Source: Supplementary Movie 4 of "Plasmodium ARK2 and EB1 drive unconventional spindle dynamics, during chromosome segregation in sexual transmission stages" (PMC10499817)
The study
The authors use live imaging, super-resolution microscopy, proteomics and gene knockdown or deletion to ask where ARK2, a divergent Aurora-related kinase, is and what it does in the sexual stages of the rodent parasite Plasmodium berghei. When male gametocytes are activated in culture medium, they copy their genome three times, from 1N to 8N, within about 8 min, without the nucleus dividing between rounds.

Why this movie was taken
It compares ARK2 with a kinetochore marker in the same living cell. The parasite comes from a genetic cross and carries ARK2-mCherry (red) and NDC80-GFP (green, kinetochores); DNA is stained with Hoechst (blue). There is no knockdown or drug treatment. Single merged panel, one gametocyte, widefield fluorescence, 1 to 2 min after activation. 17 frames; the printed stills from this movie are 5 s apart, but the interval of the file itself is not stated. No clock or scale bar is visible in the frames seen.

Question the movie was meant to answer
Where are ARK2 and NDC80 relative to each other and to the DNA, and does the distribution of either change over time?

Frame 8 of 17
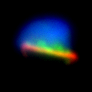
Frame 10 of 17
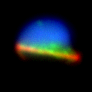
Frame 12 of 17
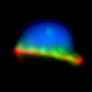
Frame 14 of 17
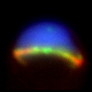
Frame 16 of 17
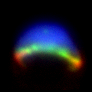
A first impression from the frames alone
ARK2 clears the spindle middle while NDC80 still bridges it. Frames: the two proteins start in one overlapping region. ARK2 is nearly even along the band around frame 6, dimmer in the middle from frame 8, and almost gone there by frame 17. NDC80 still forms a continuous bridge, with only a shallow dip in frames 16-17. Comparing middle with ends inside each frame makes global contrast changes or uniform bleaching poor explanations. Inference: either the half-spindles part before the kinetochores they carry, or the kinase leaves mid-spindle microtubules that are still present. These are different mechanisms: loss of microtubule overlap, or a local change in kinase binding, for example through EB1.

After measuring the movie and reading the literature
Kinase leaves spindle middle before kinetochores do
In the two filmed malaria male gametocytes carrying both labels, the kinase ARK2 fades from the middle of the splitting spindle shortly before the kinetochores leave it, an order the source paper already states and shows.

What could not be tested comes first: no movie shows tubulin, so whether microtubules leave the spindle middle with ARK2 is unknown, and the frame interval is not stated.

In an activated male malaria gametocyte the first spindle grows into a bar across the nucleus and then splits. The first reader saw the kinase ARK2 empty from the middle while the kinetochore protein NDC80 still bridged it. The pixels support this in the one cell of the movie. The ARK2 middle-to-end ratio falls from 0.97 at frame 6 to 0.19 at frame 17, or 0.09 above local haze; NDC80 at frame 17 is 0.75, or 0.55 above haze.

One measure went against this. Using the lowest point in the middle, haze-subtracted NDC80 was no higher than ARK2 in several frames between 8 and 12, because NDC80 is a row of beads with gaps. I therefore repeated the comparison with medians and four haze corrections: ARK2 was lower in 12 of 12 frames here and 5 of 5 in Movie 5. NDC80 is more central from the start, so the lag rests on the time courses, not on the offset. Each frame is separately rescaled, and a focus-only explanation fails because green is compact where red is faint.

Movie 5 is the only other film of both proteins. ARK2 clears first there too, making 2 of 2 cells, and NDC80 follows about one frame later above haze, two in raw values. ARK2 clears the middle in 4 of 4 cells filmed, and EB1 in 1 of 1.

The simplest reading is ordinary splitting: half-spindles part and the kinetochores along them follow. This is inference. Fixed cells in the supplement point both ways: in Supplementary Fig. 5B one half-length tubulin rod matches ARK2, while in 5A one of three cells has tubulin extending past bright ARK2. The reader's second option, that the kinase leaves surviving microtubules, thus stays open.

The paper already reports the order: ARK2 redistribution 'begins prior to that of NDC80-GFP and ends slightly earlier'. Fig. 2D prints it from this movie, Supplementary Fig. 4B from the second cell, and a fixed cell in Supplementary Fig. 5C looks similar. Earlier papers describe NDC80 and kinesin-5 bridges splitting. What is left is a ratio over time in two cells, which is confirmation and not a new finding.

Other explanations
1. ARK2, perhaps with EB1, leaves mid-spindle microtubules that persist. For: NDC80 still spans the middle; one fixed cell in Supplementary Fig. 5A. Against: the matching half-length tubulin and ARK2 rod in 5B. Needs live tubulin with ARK2 and NDC80; cannot be run here. About 18%.
2. Display scaling, haze or bead gaps create the stagger. For: the minimum-based haze-subtracted ratio does not separate the proteins in frames 7-12, and Movie 5's lag shrinks above haze. Against: medians separate them in 12 of 12 and 5 of 5 frames under four corrections; one fixed super-resolution cell looks alike. About 10%.
3. The middle leaves focus in red only, or channels are taken at different moments. Against: compact green peak at the same row; trend over many frames. About 2%.

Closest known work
Nearest: PMC10499817, the source (opened). Same movie and same order stated; left over is only the ratio measurement in 2 cells.
PMC7340582 (opened, passages): NDC80 bridge splits into two halves and contracts, with tubulin in fixed cells; no ARK2.
PMC7591757 (opened, passages): kinesin-5 bridge splits likewise and co-localises with NDC80; no lag in the passages read.
PMC10199041 (opened, passages): EB1 overlaps spindle microtubules through elongation and splitting; kinetochores attach laterally; no ARK2.
PMC11414920 (opened, passages): NEK1 with ARK2, EB1 or NDC80, not ARK2 with NDC80.
PMC13439184 (opened, passages): ARK1, lateral attachment in male gametogenesis.
PMC9934748 (source preprint) and PMC12486103 (ARK1): search result only.

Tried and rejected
First profile script failed. Minimum-based haze-subtracted ratios did not separate the proteins in frames 7-12; kept in the report, then tested with medians and four haze corrections. Strip averaging was non-monotonic, and a green-only axis misplaced the red band at frame 12. Absolute intensities were not compared because frames are rescaled. Focus-only explanation tested and rejected. Microtubule persistence could not be tested live.

